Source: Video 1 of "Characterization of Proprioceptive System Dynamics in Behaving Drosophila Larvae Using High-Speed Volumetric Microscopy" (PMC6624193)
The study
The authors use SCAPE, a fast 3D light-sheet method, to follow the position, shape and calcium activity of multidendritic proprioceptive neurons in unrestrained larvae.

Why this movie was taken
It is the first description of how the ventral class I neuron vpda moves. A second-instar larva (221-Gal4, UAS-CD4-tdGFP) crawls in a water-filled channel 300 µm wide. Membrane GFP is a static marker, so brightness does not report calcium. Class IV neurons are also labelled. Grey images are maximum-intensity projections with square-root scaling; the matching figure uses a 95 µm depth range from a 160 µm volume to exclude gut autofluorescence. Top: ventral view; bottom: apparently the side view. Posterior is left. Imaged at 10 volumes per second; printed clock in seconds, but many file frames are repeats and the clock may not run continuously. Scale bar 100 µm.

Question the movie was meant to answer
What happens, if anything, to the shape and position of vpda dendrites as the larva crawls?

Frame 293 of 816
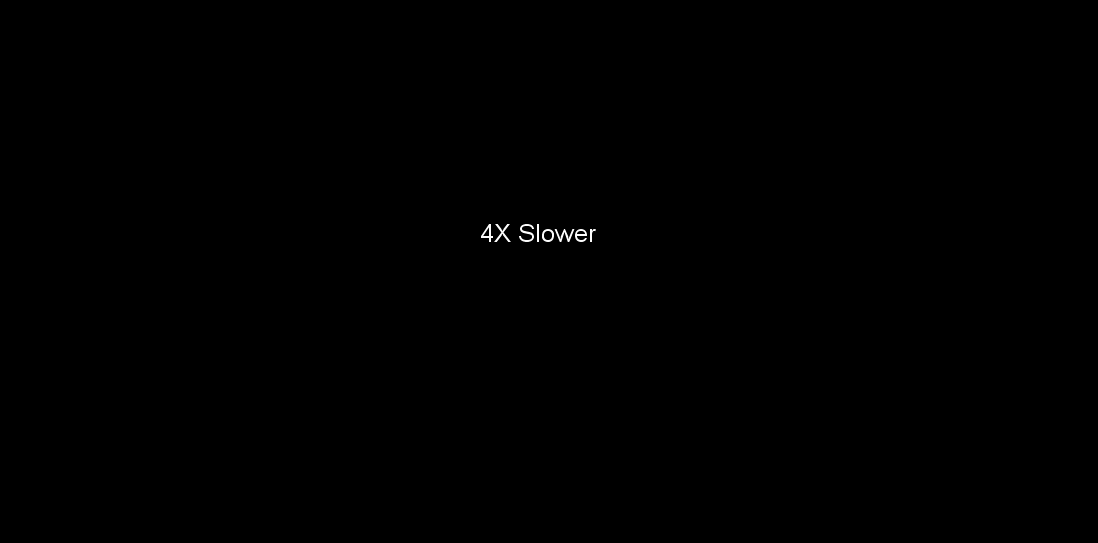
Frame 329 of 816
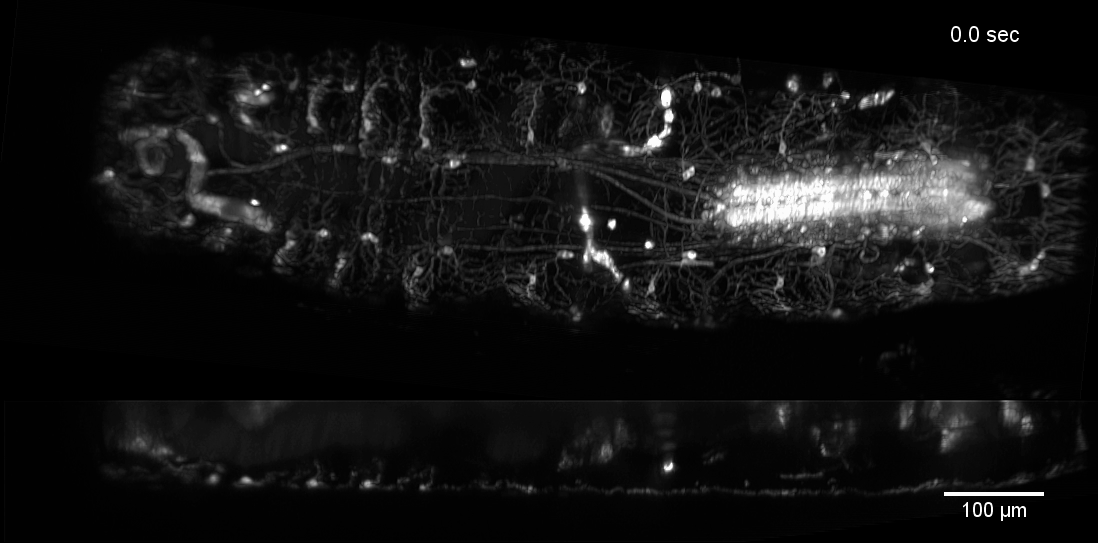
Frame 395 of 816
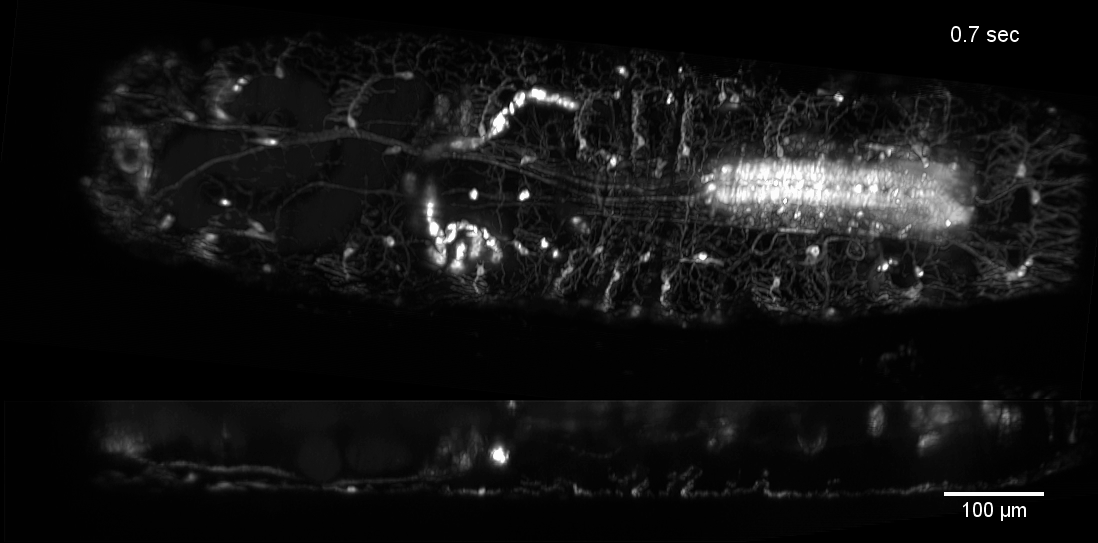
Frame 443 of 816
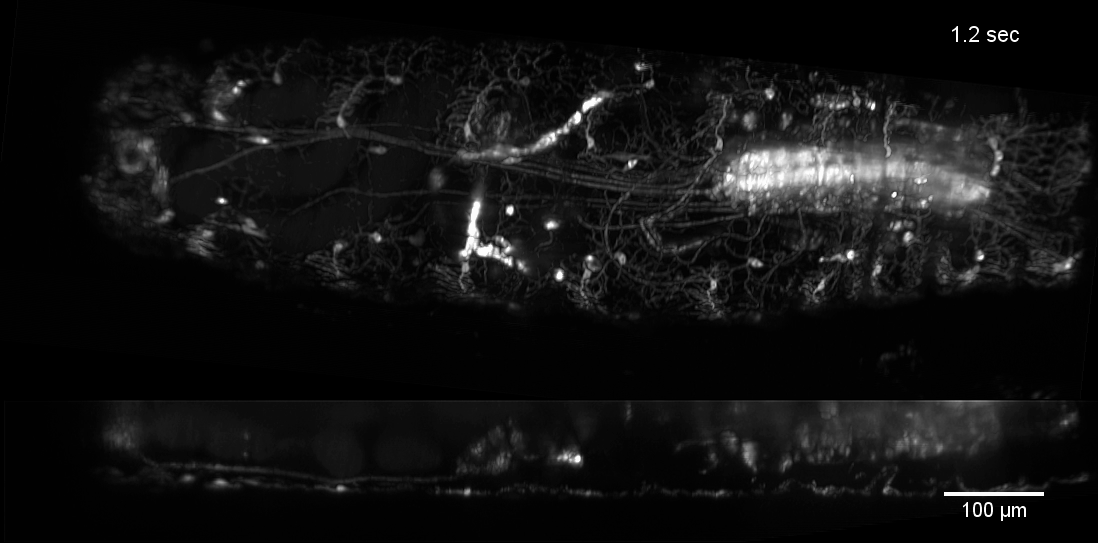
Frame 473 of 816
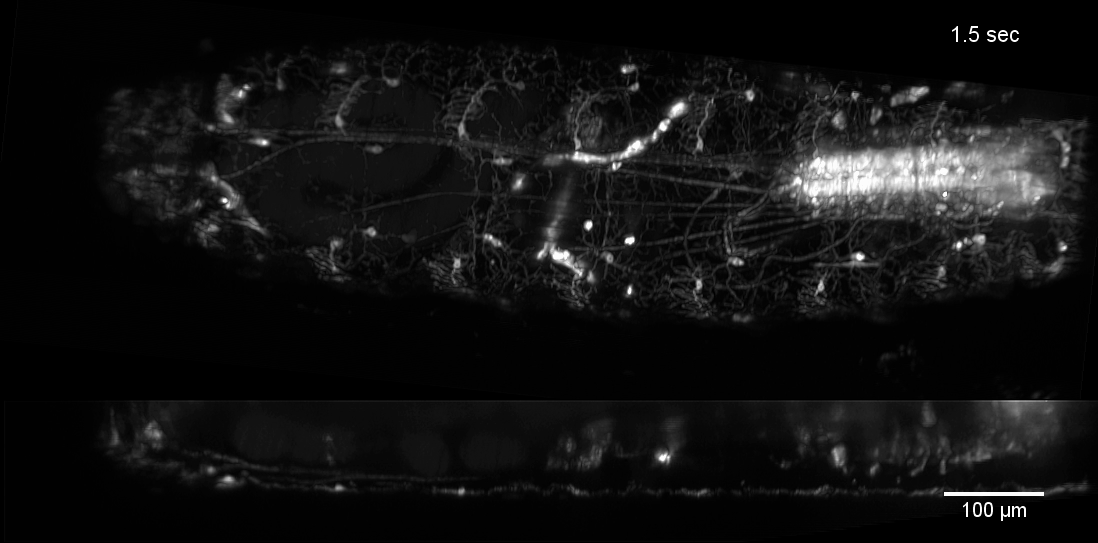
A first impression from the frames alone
A narrow, blurred waist moves along the nerve cord with the body-wall wave. Seen: where folded vpda cells flank the cord, its paired, repeated pattern is replaced by one narrower, smoother band. This begins near the visible rear part at 420, lies farther forward by 429-438 and reaches the front part by 443-455, while the rear regains its paired pattern. A similar waist appears in the second stride (247-249) and is gone by 255. The notes read this as a tilt of the cord. Inference: because the waist is local and travelling, each cord level may be lifted, squeezed or bent in turn, so central neurons may be mechanically deformed at the phase when their own segment contracts. Scattering by the folded wall and depth cropping are serious alternatives.

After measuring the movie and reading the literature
Body-wall folds lift the nerve cord in turn
As a fly larva crawls, the part of its nerve cord above the folding body wall is pushed inward by roughly 20 µm (measured in one recording), and in depth-cropped movies the same phase of each stride shows a narrow, dim waist that runs along the cord.

A crawling larva shortens one segment after another, and the ventral wall folds where it shortens. In this movie the nerve cord above the folds changes: its two bright bands give way to one narrow, smooth band, and this waist runs forward with the folds. It is real and occurs in 2 of 2 strides: the bright width falls by about 25-60% at levels 80 µm or more from the tip, in distinct volumes rather than repeats, then recovers.

Is the cord squeezed, lifted, or only badly seen? This file cannot say; its side panel misses the cord before the waist. Two companion recordings of another genotype can. In supplement 4, shown at full depth, both surfaces of the rear cord rise when the folds lie beneath it: the ventral edge by about 18-20 µm and the dorsal edge by about 20-30 µm, with no loss of thickness, in 2 of 2 strides. The cord is therefore moved, not flattened. The ventral notch has lower cord behind and ahead and travels forward. In supplement 5, shown over 70 µm, the neuropil fades at 3 of 3 mid-cord levels in each of 2 strides, while the layer of cell bodies keeps 75-96% of its width and stays sharp in the stride tested.

Some measurements cut the other way. The rear dorsal surface rises over a long stretch at once, so part of the movement is tilt. GCaMP brightness in supplement 5 also falls by about half, so dimming through the fold or with depth adds to the effect; the level nearest the tip changes little, and the front level becomes too dim to measure. The front dorsal edge could not be read.

My reading is that the fold displaces the cord inward and its bright neuropil dims or leaves the depth-limited picture. The lift is seen in one recording. That the fold is the pusher, and that the lift explains the waist in the main movie, is inferred; sideways bending or roll contributes there. Strain on neurons is untested.

The first reader's 'lifted or bent' is supported, 'squeezed' mostly is not, and depth cropping, offered as an alternative, probably makes much of the waist.

The paper does not discuss this in the passages I read, though Figure 2C shows the neuropil vanishing during contraction; Figure S1 controls only vpda signals. PMC12214772 reports that the brain bends and compresses during crawling. What remains new is the lift tied to passing folds. In practice, brightness of central neurons in depth-cropped projections can vary with stride phase even with a static label.

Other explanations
1. Scattering or blur with a still cord: about 5% as sole cause. For: waist is smooth in the main movie; GCaMP brightness also halves. Against: both cord edges move in depth (2 of 2 strides); cell bodies stay sharp at mid-cord (0.37 to 0.45, 0.44 to 0.40, 0.45 to 0.53). Likely adds dimming.
2. Sideways squeeze, a true waist: about 10% as main cause. For: apparent width halves; cell-body layer narrows by 4-25% at mid-cord. Against: that is far less than the neuropil loss.
3. Flattening from below: about 5%. Tested in supplement 4; thickness did not fall.
4. Rigid pitch of the cord: about 15% as main cause. For: rear dorsal edge rises over a long stretch at once. Against: ventral notch has lower cord on both sides and travels.
5. Roll or sideways bend: likely contributor in the main movie (centre shift about 28 px), not tested in cross-section.
6. Splices or repeats: excluded.
Probabilities overlap because causes can act together.

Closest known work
PMC12214772 (opened, passages), nearest: in freely crawling larvae the brain rotates about all three axes, bends and compresses, with cell bodies displaced many diameters; treated as an imaging problem to be corrected. Same: cord/brain deformation in crawling. Left as new: a dorsal lift of the cord at the phase when the ventral folds pass beneath, with a travelling notch.
PMC10303936 (opened, passages): peristaltic crawling induces 3D rotations, translations and deformations of the brain out of sync with external movement, citing Sun and Heckscher 2016 (not opened, so it may already describe more).
PMC9199175 and PMC11265794: seen only in search results, on crawling mechanics.

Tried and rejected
Main-movie side panel as a depth gauge: rejected, cord absent before the waist. First main-movie tip tracker jumped to other structures, replaced. First supplement 4 edge measure was contaminated by tracking circles and lost the tip; filtered versions still show circles as ventral rows of about 92-97, left out of thickness. My earlier side-view crop missed the upper half of the panel; the full panel was then measured. Second-stride numbers of supplement 5 failed in a check and were redone with a continuity tracker.

